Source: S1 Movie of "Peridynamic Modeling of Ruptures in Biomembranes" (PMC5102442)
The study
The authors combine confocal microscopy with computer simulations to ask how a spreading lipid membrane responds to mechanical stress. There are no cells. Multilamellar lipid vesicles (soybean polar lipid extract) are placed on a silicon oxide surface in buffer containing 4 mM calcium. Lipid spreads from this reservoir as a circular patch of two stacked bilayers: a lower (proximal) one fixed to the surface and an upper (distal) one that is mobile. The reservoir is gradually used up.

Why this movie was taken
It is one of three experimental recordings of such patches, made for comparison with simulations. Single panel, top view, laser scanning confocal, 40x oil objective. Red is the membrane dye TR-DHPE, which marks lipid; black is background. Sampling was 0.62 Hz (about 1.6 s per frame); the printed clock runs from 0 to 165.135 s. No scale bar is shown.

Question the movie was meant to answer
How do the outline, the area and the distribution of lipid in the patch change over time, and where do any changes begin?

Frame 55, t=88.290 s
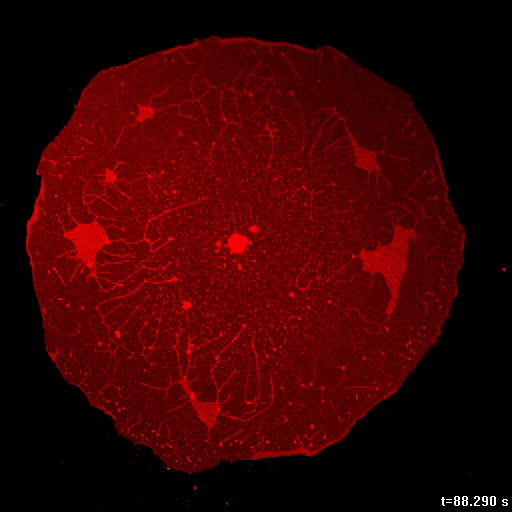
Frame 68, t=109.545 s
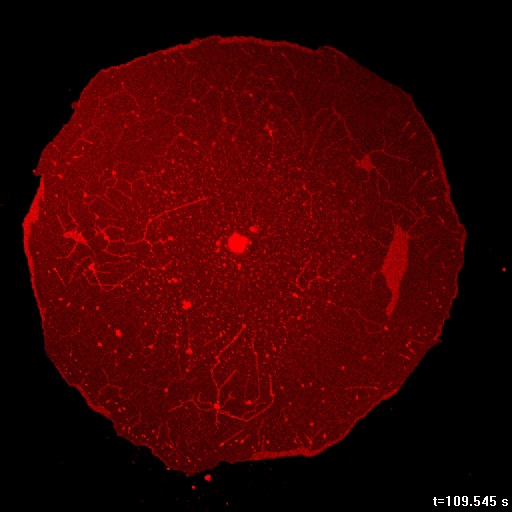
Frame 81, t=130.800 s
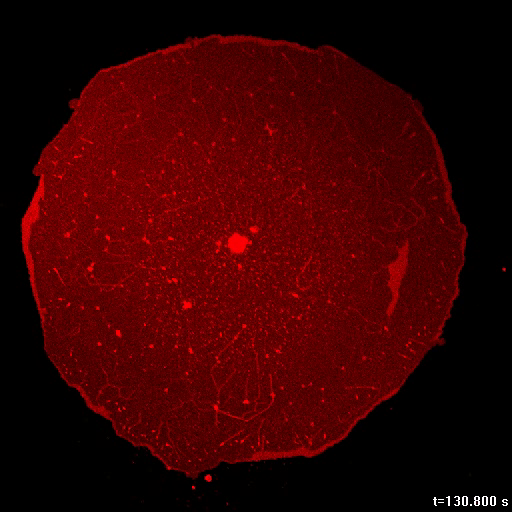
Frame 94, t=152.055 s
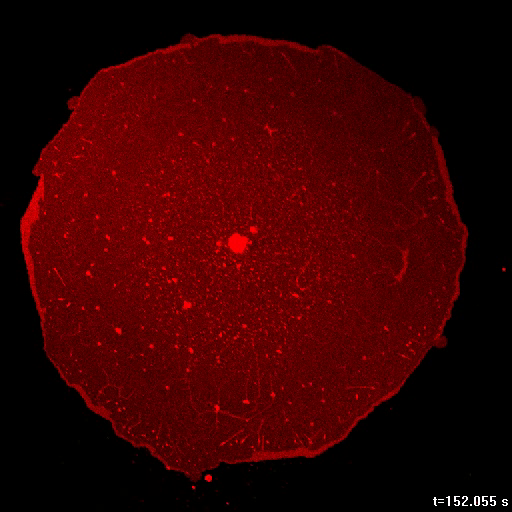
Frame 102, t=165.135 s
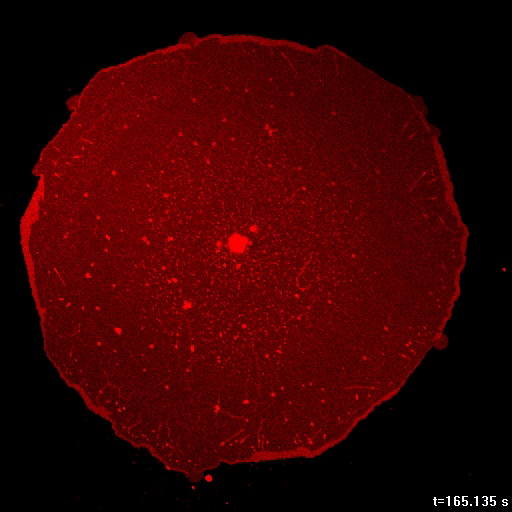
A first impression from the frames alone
Strip inner boundary stays at the old rim: the former lower bilayer may itself slide out and roll under. Seen: the clearest late strip keeps a nearly fixed, sharp inner boundary while its outer edge advances, so its double-layered area grows from an edge that had been single bilayer. A leftover upper sheet rolling outward should instead move its inner edge outward and run out. Inference: the single bilayer behind the strip slides over its own old edge, folds under at the new rim and lays fresh bilayer beneath. The inner boundary would then mark the former rim, and the lower bilayer would have become the upper one. Lipid flowing round the fold into an upper sheet with a pinned inner edge is the main alternative.

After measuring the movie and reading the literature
Single lipid sheet regrows a double-layered rim
In one torn lipid patch, two-layered strips appeared at rims that had been reduced to a single layer and widened outward from a line that did not move, at all eight places where late strips formed; which layer feeds them was not tested.

What is untested comes first. No bleaching, two-colour or height data exist, so neither flow across the border nor which layer is continuous was measured. The one proxy, native speckles just inside the border, shows no outward movement, which counts against the sheet sliding as a body.

A spreading double bilayer grows because its upper sheet rolls round the rim and becomes the lower one. When the upper sheet tears, a single, supposedly fixed bilayer remains. The reader noticed late bright strips whose inner border stays put while the outer edge advances.

That is real in this one patch. In 8 of 8 sectors with late strips, the rim first came within 15% of single-layer brightness, then brightened and widened; in 8 of 8 the inner border moved half a pixel or less after f70 while the outer edge gained 1 to 3 px. The border is not the 88 s rim, which lies 3 px further out; it is closer to the rim of about 72-74 s. Six of 8 sectors agree with that rim within 1.5 px and two lie 2.5 px inside it, so 'at or near the old rim' is as far as the data go.

What feeds the strips? Their total area triples after f56. Between f56 and f68 the isolated islands lose 2523 px while patch and strips together gain 2586 px, and on the left the island disappears as the strip grows. I infer that lipid crosses the single sheet. Against a simple account, later growth exceeds what islands and threads lose, and a 2.9% fall in sheet brightness cannot be divided between relaxation and bleaching.

Three accounts remain. The sheet may roll over its old edge, as proposed; lipid may flow round the rim into a pinned upper layer or a closed fold on a pinned junction; or a leftover lip thinner than a pixel or two may seed the strip. Proven leftovers also held a fixed inner edge for several frames before vanishing, so a fixed edge is not diagnostic.

It repeats in 0 of 2 other movies: S3's ruptured rims spread as single dim lobes, and S2 does not test it.

The source paper's Figs 1, 3 and 5 do not show it; Fig 3a-c ends before the strips. The nearest paper opened, PMC13217610, describes a fixed single-to-double border exchanging lipid, but with contraction on cooling. What is left as new is outward growth after rupture.

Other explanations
1. The reader's form, the single sheet slides bodily over its old edge and folds under: about 0.2. For: line at or near the old rim, growth from near zero. Against: speckles 3-27 px inside the line show zero shift from f48-56 to f98 (r 0.76-0.88; a synthetic 2 px shift is recovered; right sector -0.5 px, i.e. inward). Flow past pinned speckles is not excluded.
2. Same supply, other connectivity: lipid flows round the rim into a pinned upper layer, or a closed fold joined to the single sheet at a pinned junction; about 0.4 together. Single-channel images cannot separate these from 1.
3. Leftover upper sheet, perhaps thinner than 1-2 px, that seeds or makes the strips: about 0.25. For: the lowest rim peaks are 1.02-1.15, not always 1.0, so a sub-pixel lip may remain; proven leftovers at 143-149 deg also kept a fixed inner edge (221.5 px) for several frames while widening. Against: leftovers vanished by f54-56, whereas strips gain total area.
4. Optical or display artefact: under 0.03. 5. Lipid landing from solution: about 0.05, no measurement excludes it.

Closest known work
Nearest, opened: PMC13217610, supported bilayers on glass by qDIC. Same: a unilamellar-bilamellar boundary that stays fixed, proposed to be a triple junction, with lipid passing between upper lamella and single layer; single-layer edges carry a folded border. Different: there the bilamellar region contracts from its outer edge on cooling. Left as new: outward growth of such a strip at a rim emptied by rupture in a spreading patch.
PMC8399221 (opened): review of the same system; immobilised proximal sheet, tank-tread rim, rupture, leftover sheet wrapping into nanotubes; no regrown rim in the passages read.
PMC5102442: source, opened.
Not retrievable and unread: Gozen 2010 Nat Mater and related work; earlier mention there cannot be excluded.

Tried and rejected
Boundary equals the 88 s rim: rejected, off by 3 px. Boundary equals the f46 rim everywhere: rejected, 6 of 8 sectors within 1.5 px. First rim-match test returned empty values, replaced by checks. Better match to local pore arrival than to a fixed frame: not shown; at zero lag the boundary is 3.5 px off, and the agreement at +2 frames came from scanning lags. Fixed inner edge as proof against leftovers: rejected. Strip sectors advance slightly more after f56 than others (1.33 against 0.83 px f56-70) but less before (2.58 against 3.00 px f46-56), with overlapping ranges. Speckle linking over long gaps near the rim: too noisy. Outside-particle bleaching control: no signal in the window.

